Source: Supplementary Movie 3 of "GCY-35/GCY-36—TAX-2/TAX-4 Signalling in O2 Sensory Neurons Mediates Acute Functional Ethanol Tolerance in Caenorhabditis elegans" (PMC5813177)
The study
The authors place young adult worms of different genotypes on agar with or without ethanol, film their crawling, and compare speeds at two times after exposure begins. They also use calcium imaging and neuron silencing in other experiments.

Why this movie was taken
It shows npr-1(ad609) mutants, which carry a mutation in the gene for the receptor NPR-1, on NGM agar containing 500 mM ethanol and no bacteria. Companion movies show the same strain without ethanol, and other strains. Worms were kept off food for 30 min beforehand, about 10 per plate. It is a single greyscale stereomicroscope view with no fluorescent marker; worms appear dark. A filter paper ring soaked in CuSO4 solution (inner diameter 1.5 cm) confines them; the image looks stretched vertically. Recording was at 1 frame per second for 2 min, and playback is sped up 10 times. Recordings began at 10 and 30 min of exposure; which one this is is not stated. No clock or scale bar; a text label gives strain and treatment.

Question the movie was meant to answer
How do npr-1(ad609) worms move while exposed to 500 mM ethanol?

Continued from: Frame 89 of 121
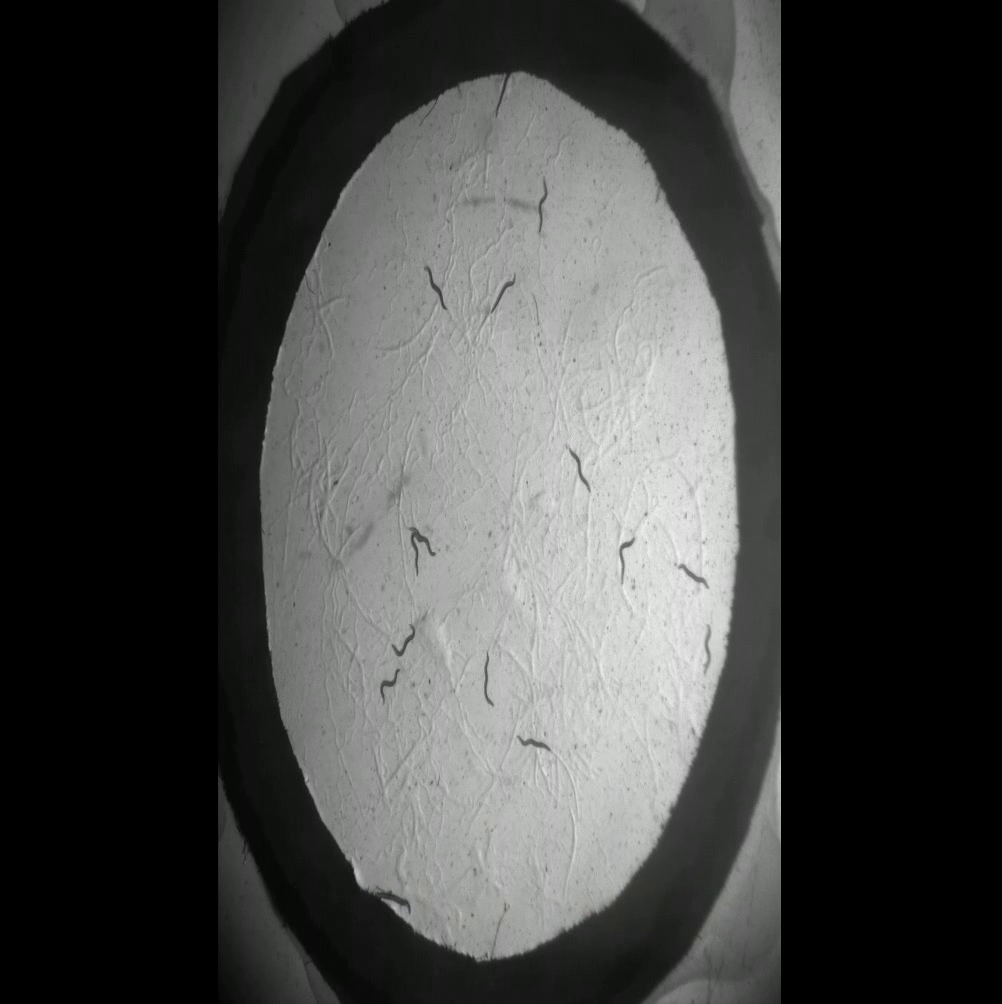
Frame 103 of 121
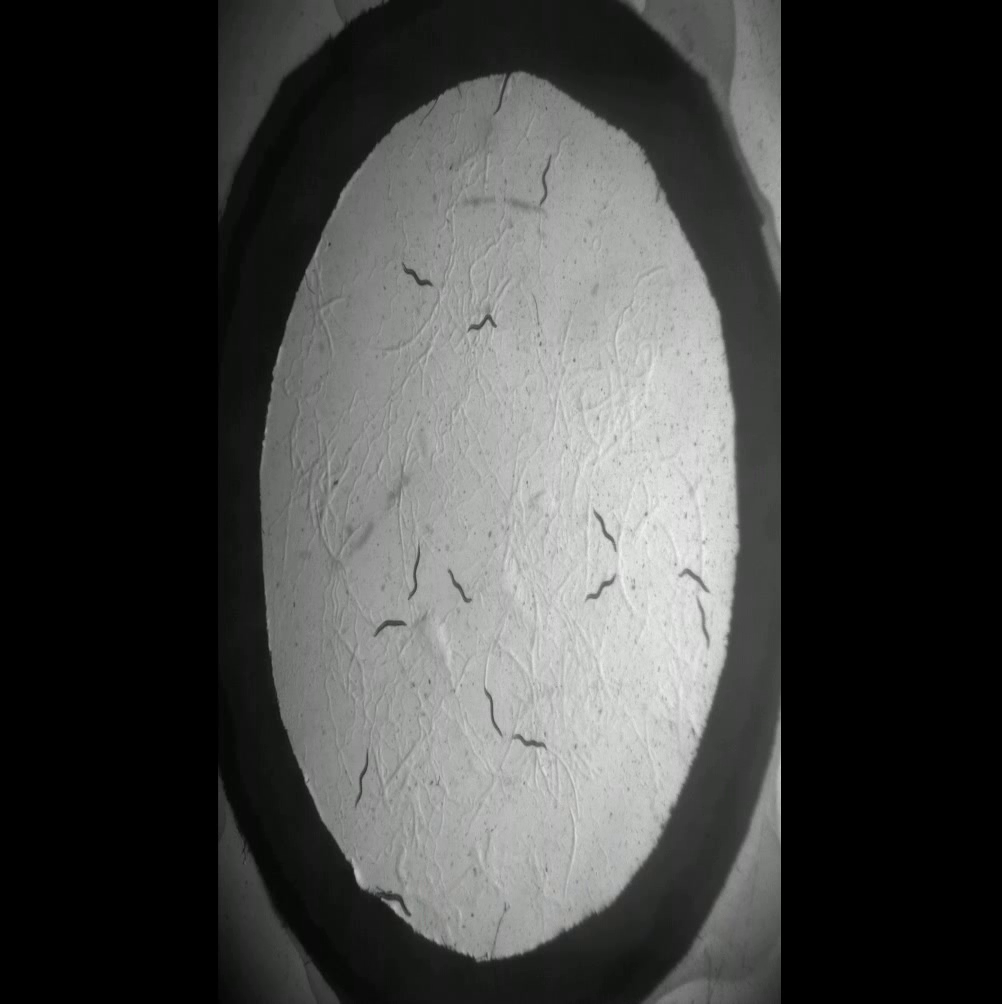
Reversal-turn steering is still intact in these ethanol-exposed mutants. The worm right of centre crawls forward, backs up for about 5 s, then hooks its leading end and leaves on a new heading. That order fits AVA-driven backing followed by SMD/RIV-type head bending as AVB drive resumes. A lower-left worm folds into a C and threads out on a different heading, and both upper worms also reorient through steep bends.

The left-hand pair separates, further weakening aggregation. One partner departs at about 0.1 mm/s; the other advances until its leading end meets the turning worm, then withdraws within about 3 s. This second retreat at contact strengthens the nose-touch explanation, though chance remains possible.

The central worm again averages about 0.1 mm/s and the lowest-left traveller about 0.13 mm/s. The lower horizontal worm and the one at the copper keep bending with little progress, so output remains uneven rather than uniformly depressed.

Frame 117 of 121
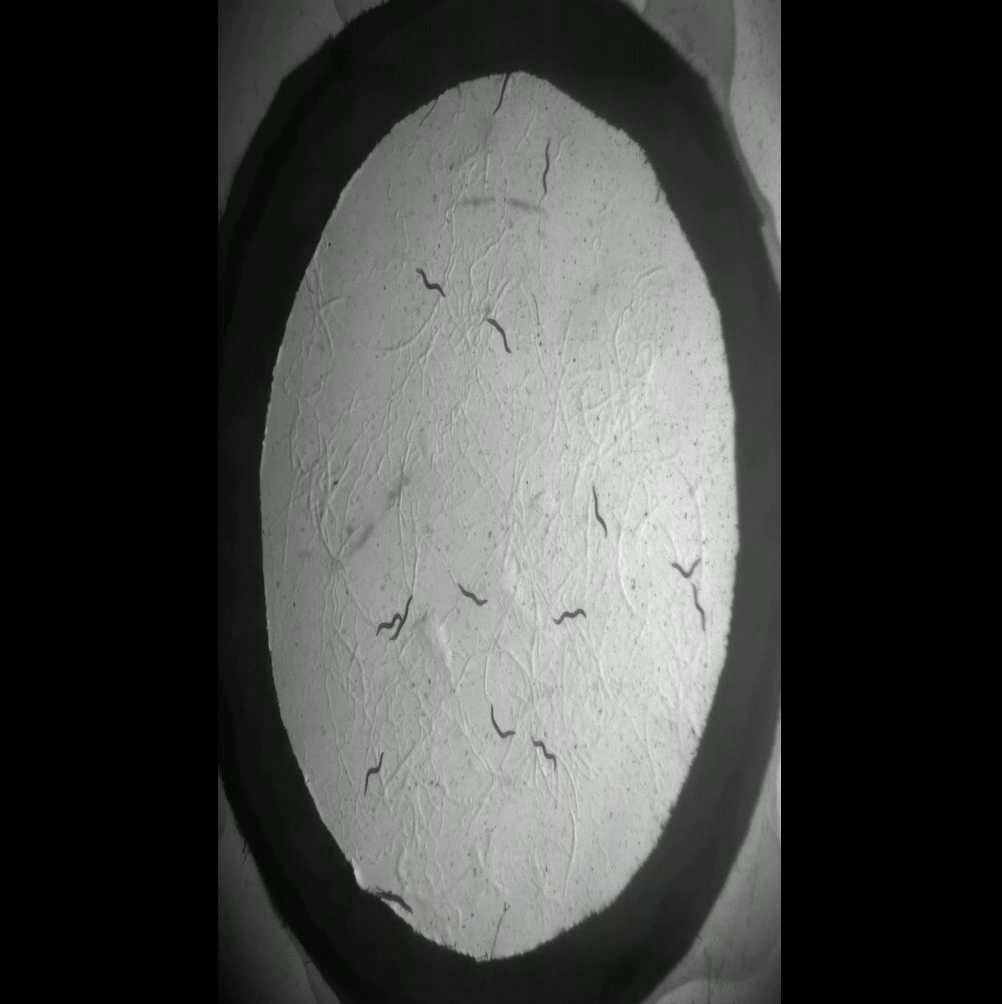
Sensory input still reaches the reversal circuit in these ethanol-exposed mutants. The lowest-left traveller crawls to the copper rim, then within about 2 s draws back and keeps retreating at roughly 0.15 mm/s, ending more bent. Retreat so soon after arrival is the clearest sign yet of copper avoidance, probably through ASH recruiting AVA, though a chance reversal remains possible.

Touch is less decisive. In the left-hand group, one worm crawls at about 0.06 mm/s into a neighbour and slides along it without withdrawing. This weakens the nose-touch explanation for the earlier retreats, and a few seconds' contact is not aggregation.

The worm that reoriented right of centre covers about 1.5 mm in 9 s, then stalls and slips back. A neighbour switches direction twice, so command-state toggling persists. The lower horizontal worm finally steers away, though slowly, while the copper-edge worm only flexes.

Near the recording's end, these mutants retain waves, turns and avoidance, with uneven travel but no general immobilization.

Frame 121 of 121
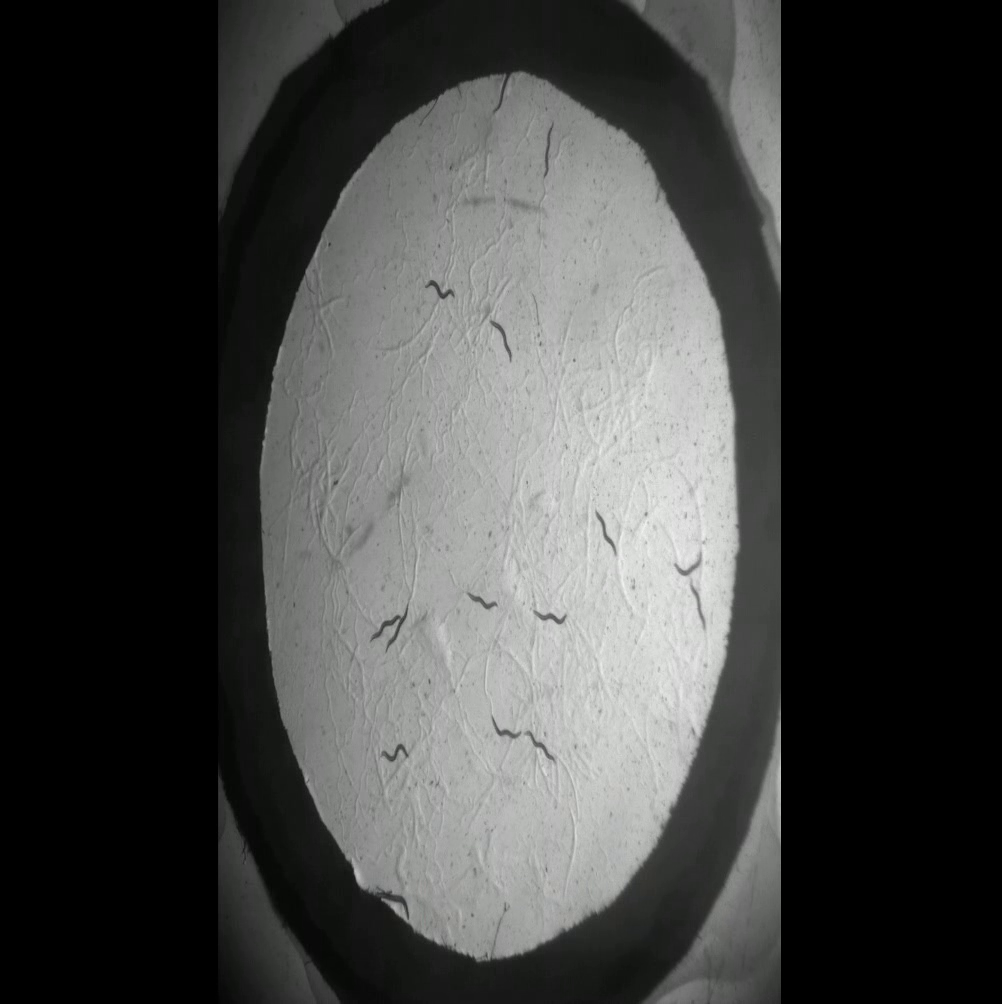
These mutants are still crawling with ordered waves as the recording ends, and the roughly 110 s shown here bring no progressive shutdown: speed along the body averages about 0.07 mm/s in both halves. The worm that reoriented right of centre shifts its bends by about half a wave while advancing at roughly 0.15 mm/s. Several others travel at about 0.07 to 0.11 mm/s, while the right-edge pair gains almost nothing.

The worm that withdrew from copper keeps moving inward at nearly 0.2 mm/s as its body swings from steep to nearly crosswise. The end that met the copper still trails, so it is still backing about 10 s after contact, presumably under AVA and A-type motor neurons. That sustained withdrawal fits avoidance, though npr-1 mutants also make longer reversals than wild type in other work (PMC5965667), so a chance reversal is not excluded.

Two lower worms approach each other until their ends nearly meet, too late to see a response. The left pair slides along one another without others joining. The copper-edge worm hooks its free end, so its muscles work although it stays put. Whether ethanol slows these worms, or NPR-1 loss protects them, requires the companion movies.

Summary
Each worm crawls by passing dorsoventral bends along its body, as motor neurons contract muscle on one side while the other relaxes. Command interneurons set direction, with AVB favouring forward and AVA backward travel. These assignments come from other work; no neuron was imaged.

The npr-1 mutants kept this system running through the roughly 110 s shown in ethanol (frames 11 to 121). By frame 25 five worms had travelled about a body length or more, while others flexed almost in place. At about frame 30 one changed its leading end and made a hairpin turn, and by frame 53 several had reversed course. Around frame 60 one that had just backed for about 7 s fed its body through a nearly fixed bend. Reversals and steep turns continued, one retreat lasting about 14 s, and at frame 110 a worm reached the copper, then backed away until the end. Contacts were brief or weakly explained by attraction, and no lasting clump formed. Fifteen worms were present: 13 in the open arena and two at the copper, partly under or against the paper, which only bent their free ends. The label hid one of these until frame 61.

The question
In 500 mM ethanol, npr-1(ad609) worms crawl actively but unevenly. Steadier travellers move at roughly 0.07 to 0.2 mm/s, estimated from the ring's stated diameter, with ordered waves, frequent reversals and steep turns. Several keep bending but gain little ground. There is neither general immobilization nor progressive decline.

This movie alone cannot show whether ethanol slowed them, but the companion movies, measured the same way, can suggest it. Mean speed along the body is about 0.07 mm/s here, 0.18 in untreated npr-1, 0.02 in ethanol-treated wild type and 0.17 in untreated wild type. So on these plates ethanol slows the mutants but slows wild type much more. This is one plate per condition with exposure time unstated, so initial resistance and faster tolerance cannot be separated.

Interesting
First, bending and travel separate between individuals. One worm near the right rim flexes repeatedly yet stays within about a body length from frame 11 to 121. Ethanol may disrupt wave coordination or direction control before muscle activity; about a third of speed samples here are below 0.03 mm/s, against about a seventh in untreated npr-1. Poor grip or individual difference could contribute. Confidence is moderate for the pattern, low for the cause. Track wave speed and slip in the same worms before and during ethanol.

Second, reversals look frequent although these worms had been off food at least 40 min, when other work reports fewer. Direction changes run at about 2.2 per worm per minute, against about 1.2 in untreated npr-1, with overlapping uncertainty. Some retreats are long, and npr-1 mutants make longer reversals in other work (PMC5965667). Ethanol, crowding, copper or genotype could contribute. Confidence is low to moderate. Score single worms in larger arenas, with and without ethanol, while imaging AVA calcium.

Third, one worm backed from copper for about 10 s, suggesting that ASH-to-AVA signalling tolerates this dose. Confidence is low, since few approaches were seen, chance reversals occur, and two worms stayed at the paper. Deliver copper drops, compare ASH-ablated worms, and measure response rate and delay across ethanol doses.

